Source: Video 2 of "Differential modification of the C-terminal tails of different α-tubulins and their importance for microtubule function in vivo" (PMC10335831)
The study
The authors examine TTLL5, a member of a family of enzymes that modify tubulin tails, for instance by adding glutamates. They use fly mutants, rescue and overexpression lines to ask what TTLL5 does in ovaries and wing nerves.

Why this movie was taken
It is the TTLL5 mutant in a set of five movies (control, this mutant, a point mutant, rescue, overexpression). It shows living stage 10B oocytes of genotype TTLL5[MiEx]/Df(3R)BSC679: an allele with a premature stop codon over a deletion removing the gene. Egg chambers were dissected in halocarbon oil and imaged with a 60x objective in transmitted light (the paper says both bright-field and DIC). There is no fluorescent marker; vesicles in the cytoplasm serve as tracers of movement. Two oocytes are included, apparently one after the other. The methods give one image every 2 s for 2 min, but the printed clock reads 00:00 in the first frame and 03:00 in the last, presumably min:s; it may restart for the second oocyte. No scale bar is visible.

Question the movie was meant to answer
How, if at all, does the cytoplasm move in oocytes of this genotype, particularly along the posterior cortex, and is any movement organised across the oocyte?

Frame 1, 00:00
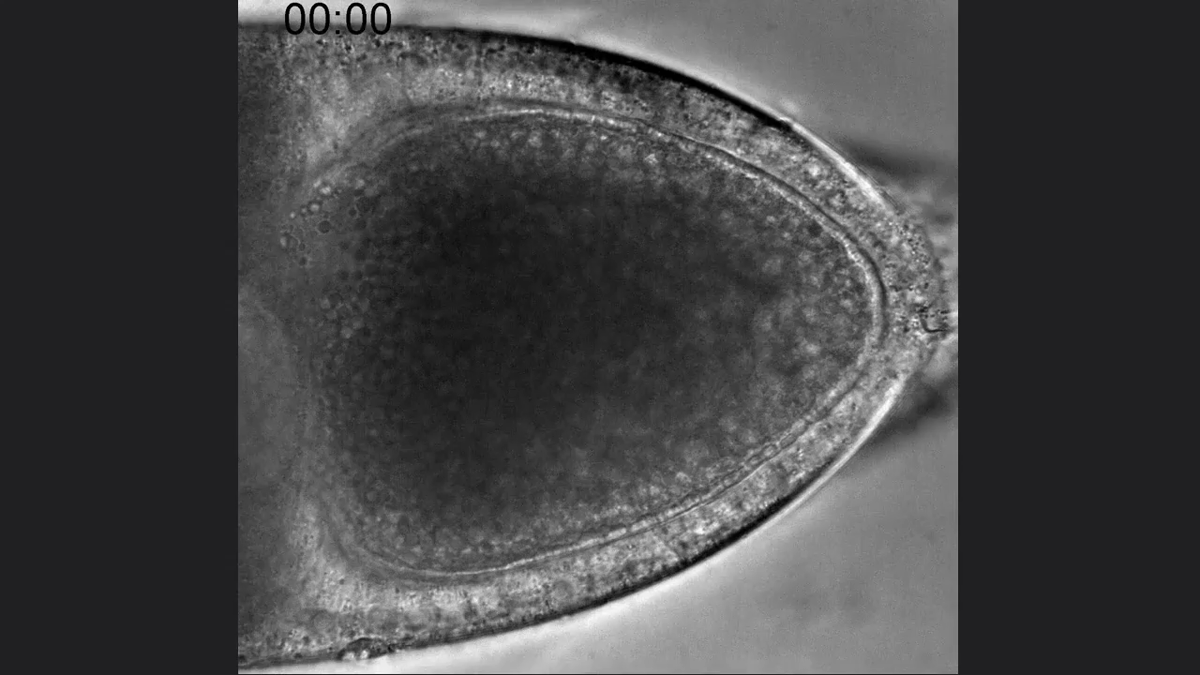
The oocyte fills most of this egg chamber, its rounded posterior pole pointing away from the nurse cells, whose edge is just visible at the anterior. A tall follicle epithelium wraps it, separated from the oocyte surface by a thin refractile layer that is probably the forming vitelline envelope. Paler tissue wedging in at the anterior corners probably includes centripetal follicle cells, which would fit stage 10B.

In wild-type oocytes at this stage, kinesin-1 drives fast streaming by carrying cargo along microtubules and sliding microtubules against one another, dragging the viscous cytoplasm with them. Streaming mixes nurse-cell contributions with the ooplasm and helps bring determinants such as *oskar* mRNA to the posterior cortex. Kinesin works on the tubulin surface, so losing an enzyme that modifies tubulin tails could alter its activity or the microtubule array; this mutant tests whether flow needs TTLL5.

The oocyte looks intact and well provisioned: yolk makes its centre nearly opaque, while vesicles stand out in the thinner periphery, including just inside the posterior cortex, and round droplets gather near the nurse-cell border. The mutant has therefore grown and taken up yolk. Vesicles show no obvious alignment into streams, but one still frame cannot reveal whether they move, so flow remains undetermined.

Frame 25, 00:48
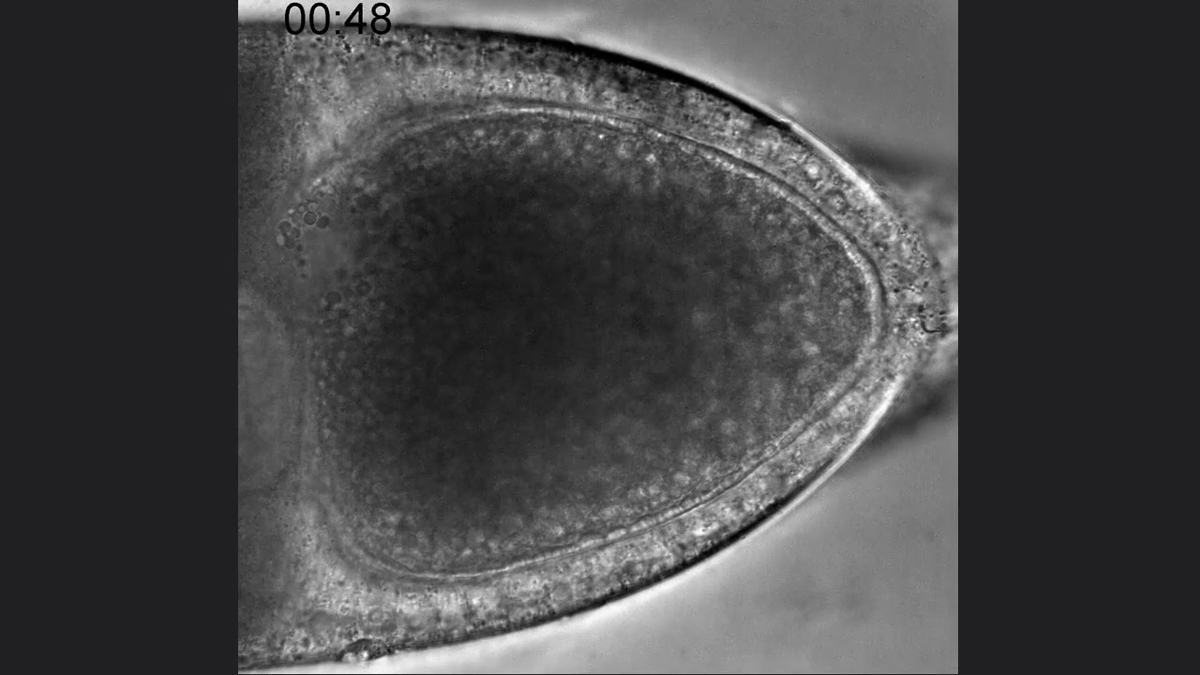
Over these 48 seconds the mutant ooplasm streams slowly through its core while its posterior cortex stays quiet. The faint yolk granules of the opaque centre move together across the oocyte, from the side of the clear anterior patch toward the opposite side, at roughly 6% of the oocyte's length per minute. At its posterior edge this belt weakens and bends back, like one arm of an eddy. The current does not reach the posterior pole: a bright vesicle just inside the posterior cortex, and another beneath the lateral cortex, stay almost in place. At the nurse-cell border, droplets regroup around a clearer patch, by local transport or perhaps a small focus shift.

Neighbouring granules share a direction only if many forces act together, so some coordinated motor activity survives without TTLL5. Kinesin-1 is the likely source, because oocytes lacking it have no cytoplasmic flows at all (PMC2034408). What differs is where the flow goes. In the control movie the current sweeps round close to the posterior cortex; here, microtubules near that cortex may be misaligned or poorly used by motors. A rotation about the oocyte's long axis is another possibility, since it would look transverse in one optical plane and slow near the pole.

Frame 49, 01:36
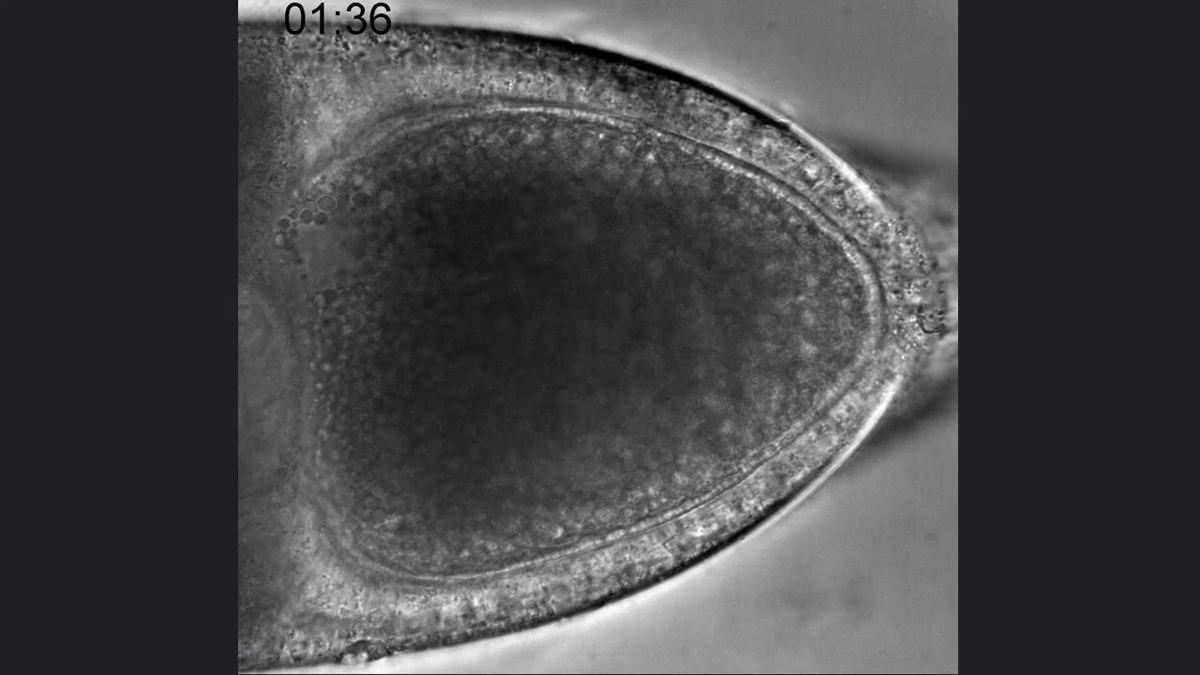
The mutant's core current persists for another 48 s in the same direction and at about the same speed, so it is a sustained stream and not a passing jostle. Yolk still crosses the centre from the side of the clear patch toward the opposite side, covering about 5% of the oocyte's length in this time, and still fades toward the posterior. The bright vesicle inside the posterior cortex and its immediate neighbours hold their places. In wild-type oocytes, fast streaming at a few hundred nanometres per second would carry free vesicles roughly ten micrometres in that time.

The stationary vesicles could be tethered to cortical actin, but the finer ooplasm around them shows little drift either, so the posterior cortex itself seems to lack a strong current. In wild type, the cytoplasmic actin mesh starts to disappear from the oocyte's centre during stage 10B (PMC2034408). A mesh lingering near the surface could therefore give a mobile core inside a quiet rim, as could weak motor force on cortical microtubules.

At the anterior corner, droplets shift around the clear patch while the patch itself persists. It is probably the oocyte nucleus, which normally sits at the dorsal anterior corner.

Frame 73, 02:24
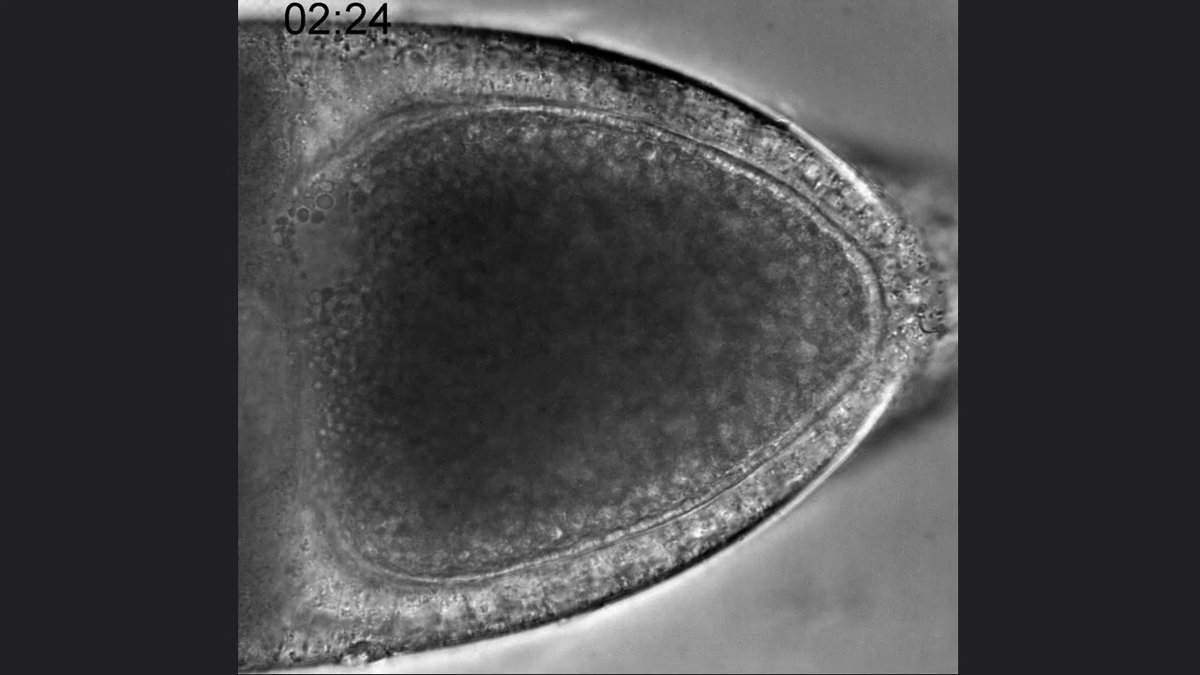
The two parts of the mutant ooplasm still behave differently: the yolky core keeps crossing from the side of the clear patch toward the opposite side, at roughly 6% of the oocyte's length per minute, while the posterior cortex carries no comparable current after nearly two and a half minutes. The bright vesicle near the posterior cortex remains at almost the same spot, though it grows fainter, and a vesicle under the lateral cortex barely moves. The core flow again slackens and curves back before it reaches the pole.

In wild-type oocytes, the movements of stages 8 to 10A are slower and uncoordinated, and fast directional streaming starts in stage 10B as the actin mesh is lost (PMC2034408). This core current has a constant direction, so it does not resemble that earlier seething; it looks more like streaming that is confined to the interior. A mesh persisting near the cortex, poor kinesin engagement there or failed cortical microtubule alignment could each confine it, and nothing here distinguishes them.

At the anterior, droplets become more conspicuous on one side of the clear patch, but the patch holds its position, still compatible with the nucleus.

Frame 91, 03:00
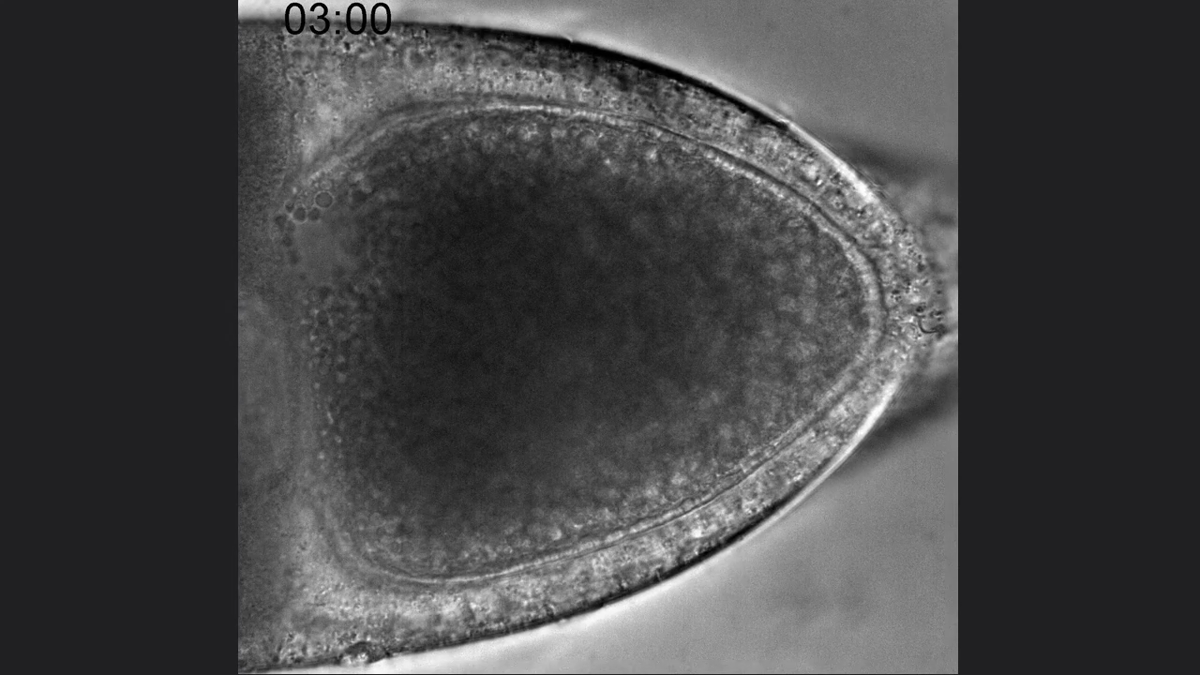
The first mutant oocyte ends three minutes of recording with its core current still running and its posterior cortex still without one. Central yolk keeps moving toward the side opposite the clear patch, no slower than before, while vesicles under both lateral cortices form much the same bands. The pale yolk texture inside the posterior pole changes in outline without drifting together along the cortex.

At the anterior, the clear patch, probably the nucleus, stays in place. A few large droplets beside it persist in nearly the same cluster, while those on its other side become smaller-looking and regroup, partly because of a slight focus change.

Loss of TTLL5 has therefore not abolished motor-driven flow here. It more likely changes the pattern: force still adds up in the interior, but does not entrain the ooplasm beside the posterior cortex, where the control movie's streams run fast. If so, delivery of *oskar* and other determinants to that cortex, and mixing with material arriving from the nurse cells, could be less efficient, though this movie does not show them. The core stream in a single oocyte could also reflect the focal plane, a rotation seen obliquely or a slightly young stage, so a second oocyte is needed.

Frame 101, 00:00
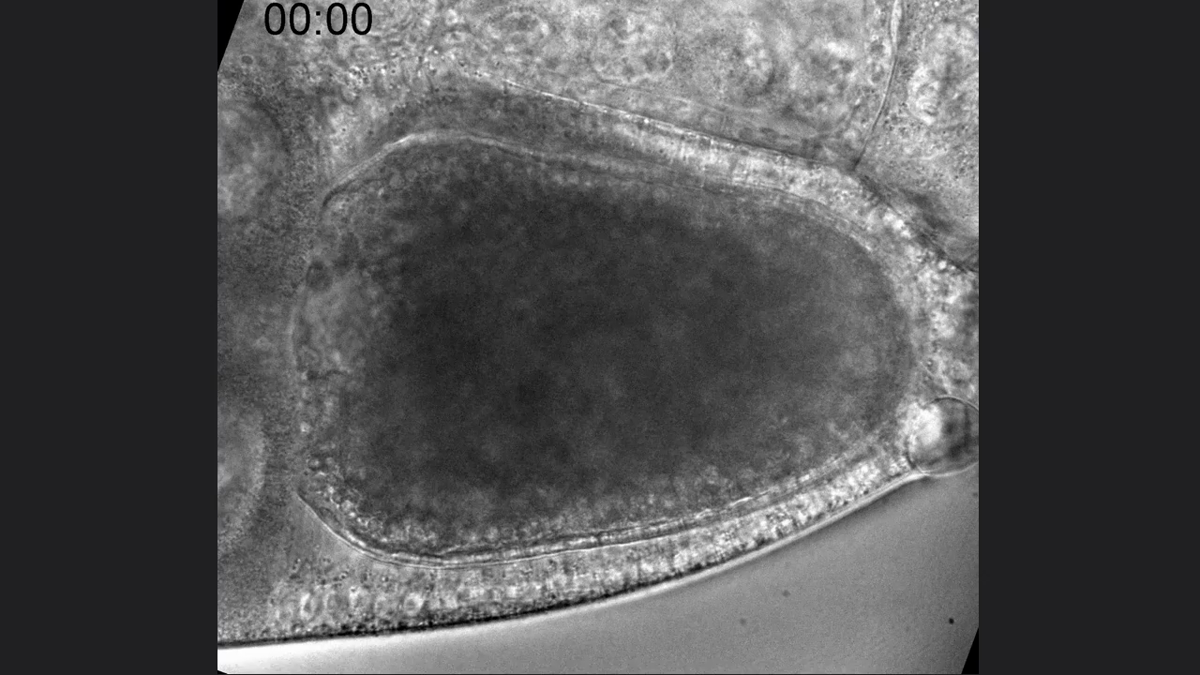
The recording now moves to a second TTLL5 mutant oocyte and its clock restarts, so differences from the last frame are between two animals' cells or egg chambers, not movement. This oocyte has also grown to fill most of its chamber and packed its centre with light-blocking yolk. Tall columnar follicle cells line it, and large rounded nurse-cell nuclei lie just across the anterior border, so the nurse cells have not yet emptied, which fits a stage close to the first oocyte's. Oogenesis thus reaches this point without TTLL5 in both.

A paler region at the anterior margin may be the oocyte nucleus or yolk-poor ooplasm. Vesicles stand out along one lateral cortex and in the anterior corner, but the posterior ooplasm looks finer-grained and less contrasted, perhaps because of focus, leaving fewer tracers there. One still frame cannot show flow; the test is whether yolk in this core also streams while the ooplasm beside the posterior cortex stays quiet, which would make a chance defect in the first oocyte less likely.

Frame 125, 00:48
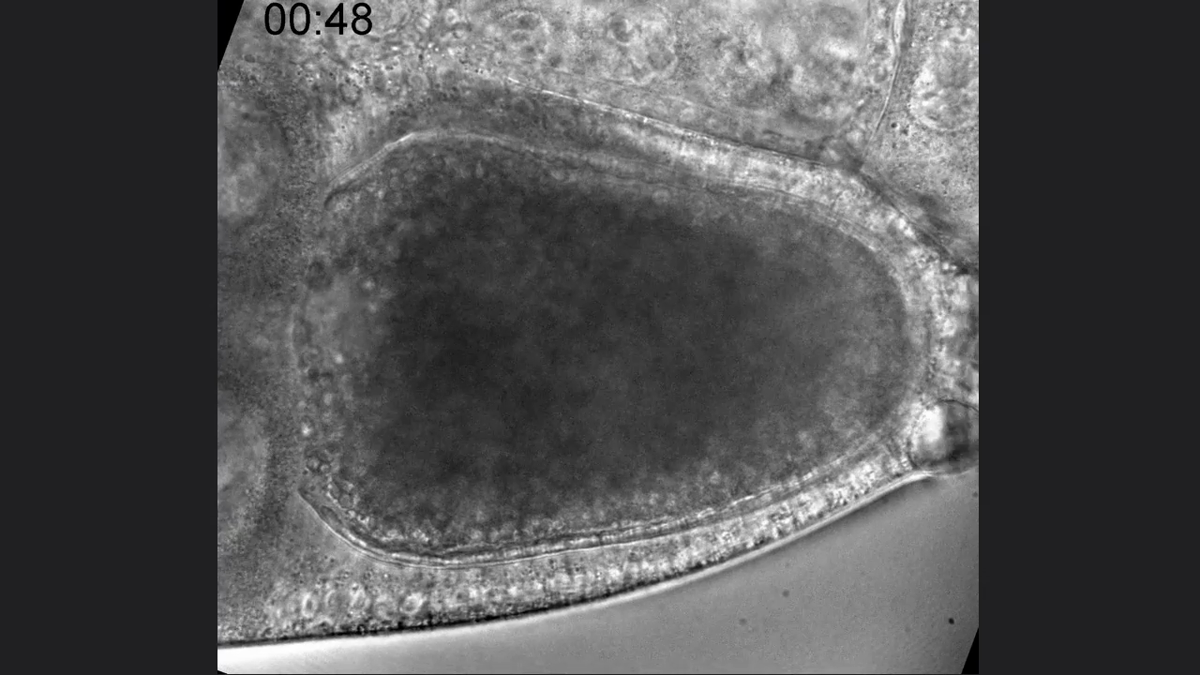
The second TTLL5 mutant oocyte also streams through its core, here as a slow eddy in its anterior and middle. Yolk in the anterior half moves obliquely from the side facing the neighbouring egg chamber toward the anterior margin on the free side; nearer the middle it runs back the other way, closing the loop. Speeds are about 5 to 6% of the oocyte's length per minute, similar to the first oocyte, although the path is different.

The eddy weakens toward the posterior. Inside the posterior cortex, a pale patch of ooplasm stays in roughly the same area for over 30 s, then loses definition without passing along the cortex as a current would carry it. The vesicles beneath the lateral cortices remain in bands. At the anterior margin, the pale region holds its place while small droplets beside it rearrange, which favours the nucleus over freely mixing ooplasm.

Both oocytes therefore combine a moving core with a quiet posterior cortex, so this is less likely to be a chance defect. Motors still produce shared force, probably through kinesin-1, but that force seems not to reach or not to arise at the posterior surface. Scarce posterior tracers could hide weak or brief flow.

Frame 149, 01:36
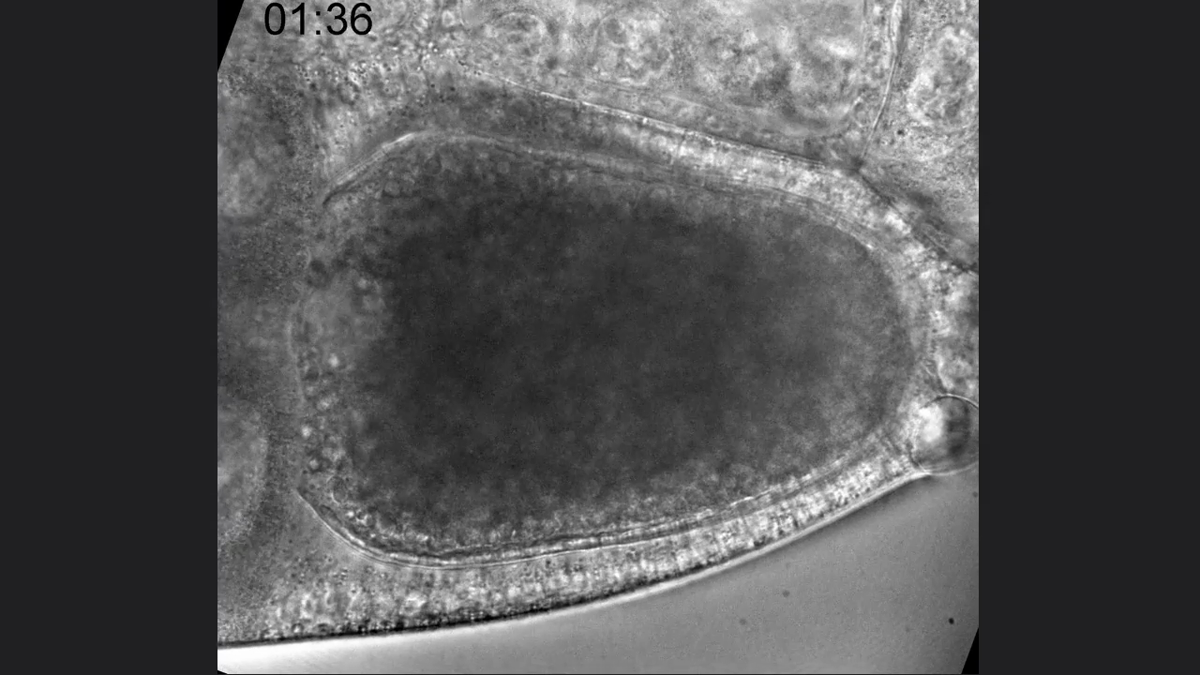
The core eddy in the second mutant continues for another 48 s: anterior yolk keeps sweeping toward the free side of the anterior margin, while yolk in the middle returns toward the side facing the neighbouring chamber. Its position stays much the same, so it is a stable circulation and not local shuffling. Inside the posterior cortex the fine yolk texture changes, but no patch can be followed along the cortex. About halfway through, the posterior end of the whole chamber shifts slightly, follicle cells included, so that brief jolt is not flow. The vesicles under the lateral cortices keep their bands.

At the anterior, small bright droplets regroup beside the pale region, which stays put though its edge is fainter. Thus the eddy slides past the probable nucleus without dislodging it, which suggests that the nucleus is anchored.

The oocyte's border with the nurse cells holds steady, so there is no sign that dumping is pushing cytoplasm in and driving the eddy from outside. In wild-type egg chambers, fast streaming begins around the onset of dumping, so a slightly young oocyte could have a current that has not yet spread to the posterior cortex; stage-matched controls are needed to attribute this pattern to TTLL5 loss.

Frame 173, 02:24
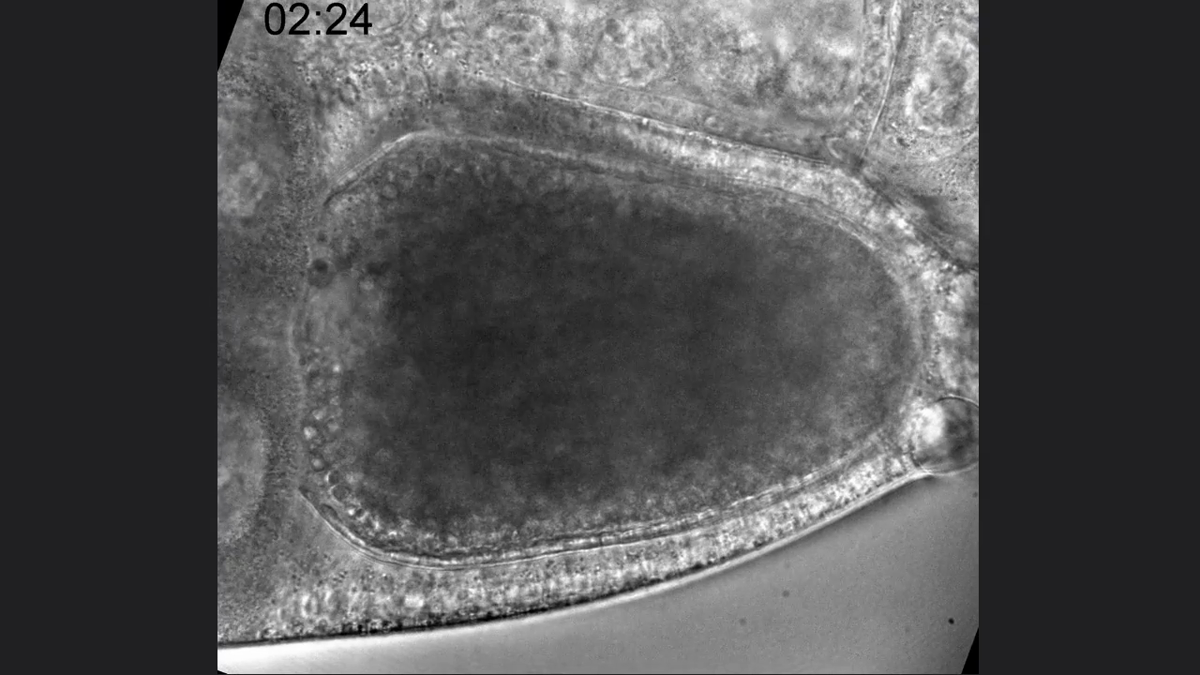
The second mutant oocyte keeps its core eddy, now clearest as opposed currents across the anterior and middle thirds at about 5% of the oocyte's length per minute. The stillness lies at the margins: a bright droplet beside the pale anterior region keeps almost the same position for the full 48 s although yolk flows nearby, so it is probably held at the anterior cortex or sheltered from the stream. Other droplets along that border become sharper and a dark one more conspicuous, but nurse-cell detail also sharpens, so much of this is probably focus. No posterior patch travels along the cortex.

The vesicle-rich rim and dense yolk core remain distinct. The control movie shows similar layering in oocytes that stream vigorously, and in other work yolk at early stage 10B is evenly suspended even when streaming is blocked, separating only during and after dumping (PMC13622435). The layering therefore says little about TTLL5. The pale region holds its place, compatible with an anchored nucleus.

Motors therefore still set the interior in motion, while the posterior cortical ooplasm, where a stream could deliver material to the pole, is left out.

